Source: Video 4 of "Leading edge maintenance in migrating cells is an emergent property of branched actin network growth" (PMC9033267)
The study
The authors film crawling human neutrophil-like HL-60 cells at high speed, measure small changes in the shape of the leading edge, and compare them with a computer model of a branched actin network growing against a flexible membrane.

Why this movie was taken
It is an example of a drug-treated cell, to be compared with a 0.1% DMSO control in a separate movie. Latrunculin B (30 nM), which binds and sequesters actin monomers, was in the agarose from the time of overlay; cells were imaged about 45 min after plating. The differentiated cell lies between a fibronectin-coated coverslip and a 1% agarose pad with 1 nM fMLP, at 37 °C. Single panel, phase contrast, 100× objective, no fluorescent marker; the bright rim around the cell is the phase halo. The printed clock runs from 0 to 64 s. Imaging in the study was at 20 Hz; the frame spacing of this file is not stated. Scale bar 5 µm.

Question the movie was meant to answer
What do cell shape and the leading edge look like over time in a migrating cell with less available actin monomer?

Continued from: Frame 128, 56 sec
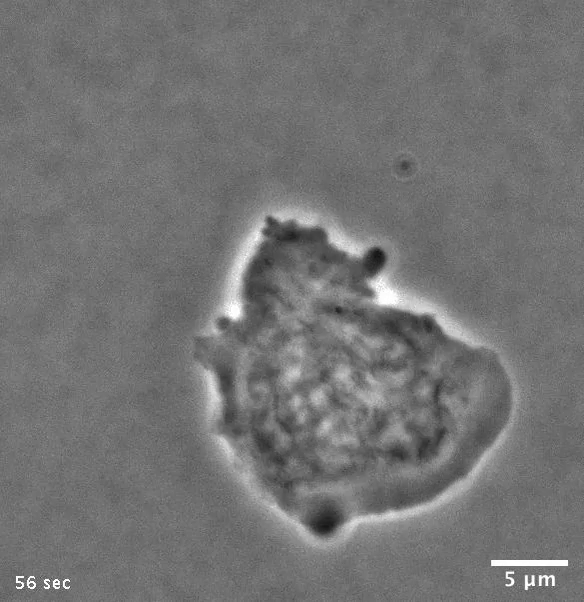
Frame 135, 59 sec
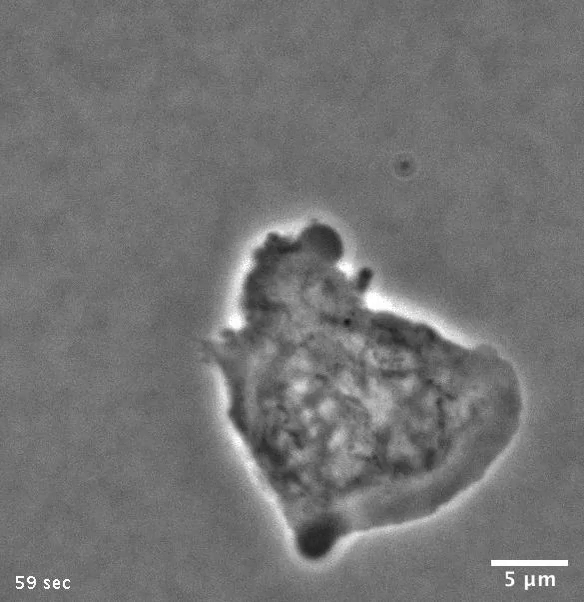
The cell is sending out a second bleb-like swelling at its uropod while the rear keeps retracting. Beside the knobbly tip, a small bump rounds up and expands steadily into a smooth dome about 2.5 µm wide with few granules, as expected when pressurised cytoplasm fills membrane with weak cortical support. The tip still moves in by about 1 µm, so unlike during the first swelling, rear advance does not stall as this one grows. The old necked bead thins to a short rod, perhaps draining back.

The knob at the front darkens and advances steadily by about 1.5 µm, roughly double its neighbours. The collapsed flank behind it withdraws and straightens, leaving the knob at a sharp corner. The new uropod dome makes a pressure-driven origin more plausible here, but a ruffle remains possible.

The pale lagging lobe frays into fine spikes, probably retraction fibres, supporting residual adhesion. At the opposite end, the lamellipodium still spreads about 0.6 µm with a smooth edge, so actin-driven protrusion persists there.

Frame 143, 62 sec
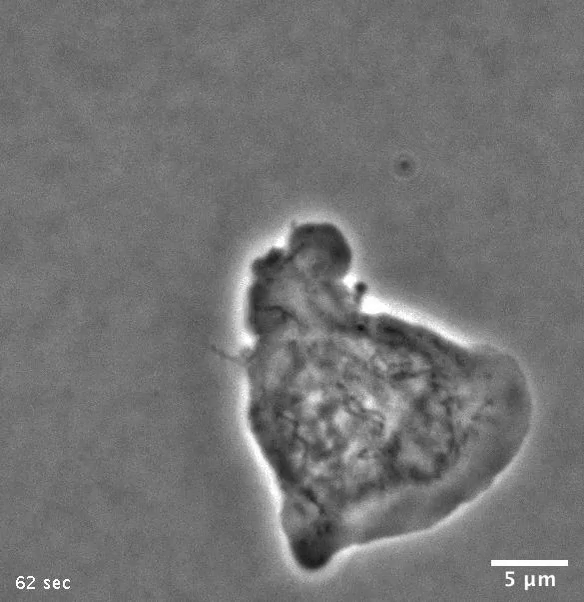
The cell's second uropod swelling keeps filling but slows outward. It widens from about 2.5 to nearly 4 µm, while its outer side gains only about 0.6 µm in 3 s, most of it in the first second. Part of that width is exposed as the knobbly tip beside it pulls in by about 1 µm and opens a cleft. Slowing again fits a bleb running short of pressure or regaining cortex. The old rod becomes a smaller bead on a thin neck, consistent with draining.

On the collapsed side, the flank withdraws about 1.4 µm and the frayed lobe thins to a single fibre, strongly supporting residual adhesion being stripped down to one retraction fibre.

The front knob advances only about 0.6 µm, no longer outrunning its neighbours. It pales as granules enter, and the margin just behind it bulges outward by about 0.5 µm. Cytoplasm flowing in favours the pressure-driven reading over a ruffle, without excluding one. The rest of the front still gains 0.6-0.8 µm with a smooth arc, so actin-driven protrusion continues alongside.

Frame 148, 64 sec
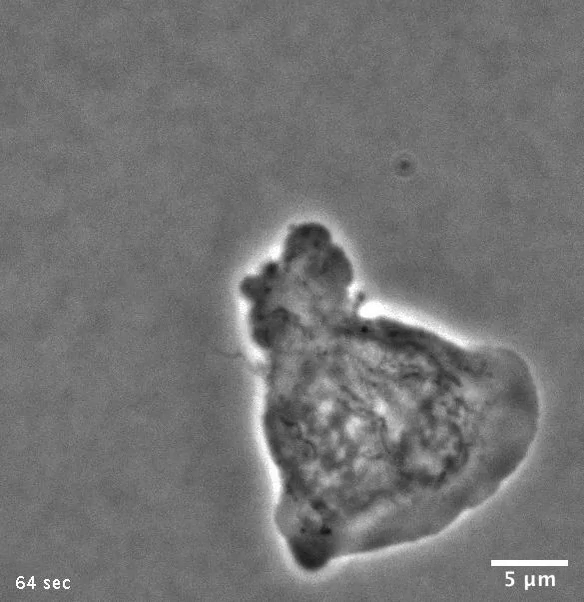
The cell has stopped enlarging its second uropod swelling and is beginning to fold it inward. Its outermost surface holds still while a crease cuts in by about 0.8 µm over 2 s, dividing the smooth dome into two lobes. Returning cortex contracting unevenly under myosin II could do this, though so could cytoplasm draining from slack membrane. The old necked bead almost disappears, so most of its contents have probably drained back. On the tip's other side a small knob pushes out about 0.6 µm, probably another pressure outlet.

The collapsed flank still withdraws about 1 µm. Its retraction fibre fades and no longer visibly reaches the cell, so it may have detached, though the halo could hide a thin link.

At the front, the knob stalls, while the neighbouring lamellipodium advances roughly 0.5 µm and fills the notch between them, so lagging growth there was recoverable. Under 30 nM latrunculin the cell has thus kept a protruding, shallowly scalloped front throughout; whether its irregularities exceed normal needs the DMSO control.

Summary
The HL-60 cell crawls by pairing actin growth, which pushes the front membrane out, with rear retraction, probably powered by myosin II. Despite 30 nM latrunculin B, its front advances about 14 µm in 64 s, near 0.2 µm/s. Between about 10 and 28 s the cell spreads sideways, from roughly 22 to 25 µm wide, while its uropod shortens and its front slows from 0.22 to about 0.16 µm/s. Flanks retract directly beside protruding corners, so the two behaviours stay separate. Spreading then stalls. By 33 s one lateral lobe is pale, ragged and withdrawing; it collapses by about 6 µm from 33 to 42 s, leaving spikes and a bead. Meanwhile the front speeds up to about 0.25 µm/s, protrusion shifts toward the opposite end, and the cell turns by about 60°. The uropod tip stands still from about 34 to 46 s while its side swells; this smooth, bleb-like swelling stops growing near 49 s, shrinks by 52 s, and a second forms at 56–64 s. The cell ends with a broad, granule-free lamellipodium on one side, a dark knob at the other end of the front, and a lobed uropod.

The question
With less available monomer, the cell still polarises, protrudes and turns. Its front stays mostly a continuous arc with shallow scallops (0, 17 and 33 s), and most notches soften or fill within seconds. Larger irregularities come later: a ragged, failing lobe (33 s), a notch and lagging fringe (49 s), and a knob beside a smooth lamellipodium (64 s). Overall shape changes from a wide fan to a narrower, turned cell. The study's DMSO control cell helps: its front advances faster, about 0.3 µm/s, with a smooth arc, and over 37 s it shows no front knob or uropod swelling like these. Yet it too loses a ragged lateral lobe (about 6–20 s), so lobe collapse need not be a drug effect. Slower advance and the late knob and swellings could be, but one cell on each side cannot establish it, and fine edge fluctuations need 20 Hz measurement; this file shows a new image only every 1.1 s.

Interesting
1. Fast lobe collapse, stalling of the uropod tip and the first uropod swelling all begin near 34–35 s. Displaced cytoplasm or contraction may raise pressure that escapes where the rear cortex is weak. The timing is clear, the link a guess. Growth over about 14 s fits a bleb, but the swelling is lost within seconds, whereas blebs usually retract over 1–2 min (PMC4632591). Confined neutrophils lacking WAVE or Arp2/3 can move by blebs (PMC6805013), so confinement or latrunculin could contribute. Test with cortical actin, myosin and membrane reporters, blebbistatin, and swelling counts in controls.

2. The lobe pales and becomes ragged (28–33 s) before its fast retraction, while the front slows, then recovers as the lobe is lost. Two ends may compete through membrane tension or monomer. In HL-60 cells with split fronts, stretching weakens both, and a retracting front tends to finish retracting (PMC10150694). The order here is clear, the cause a guess. Test with F-actin, myosin and Rac reporters, tension measurements, local photoactivation of Rac, and a latrunculin dose series.

3. The front knob outpaces its neighbours (52–59 s), then slows as granules enter and stalls by 64 s. It may be a bleb within an actin-driven front, or a ruffle; I lean weakly toward a bleb. Test with simultaneous membrane and F-actin imaging: a bleb should initially lack cortex.

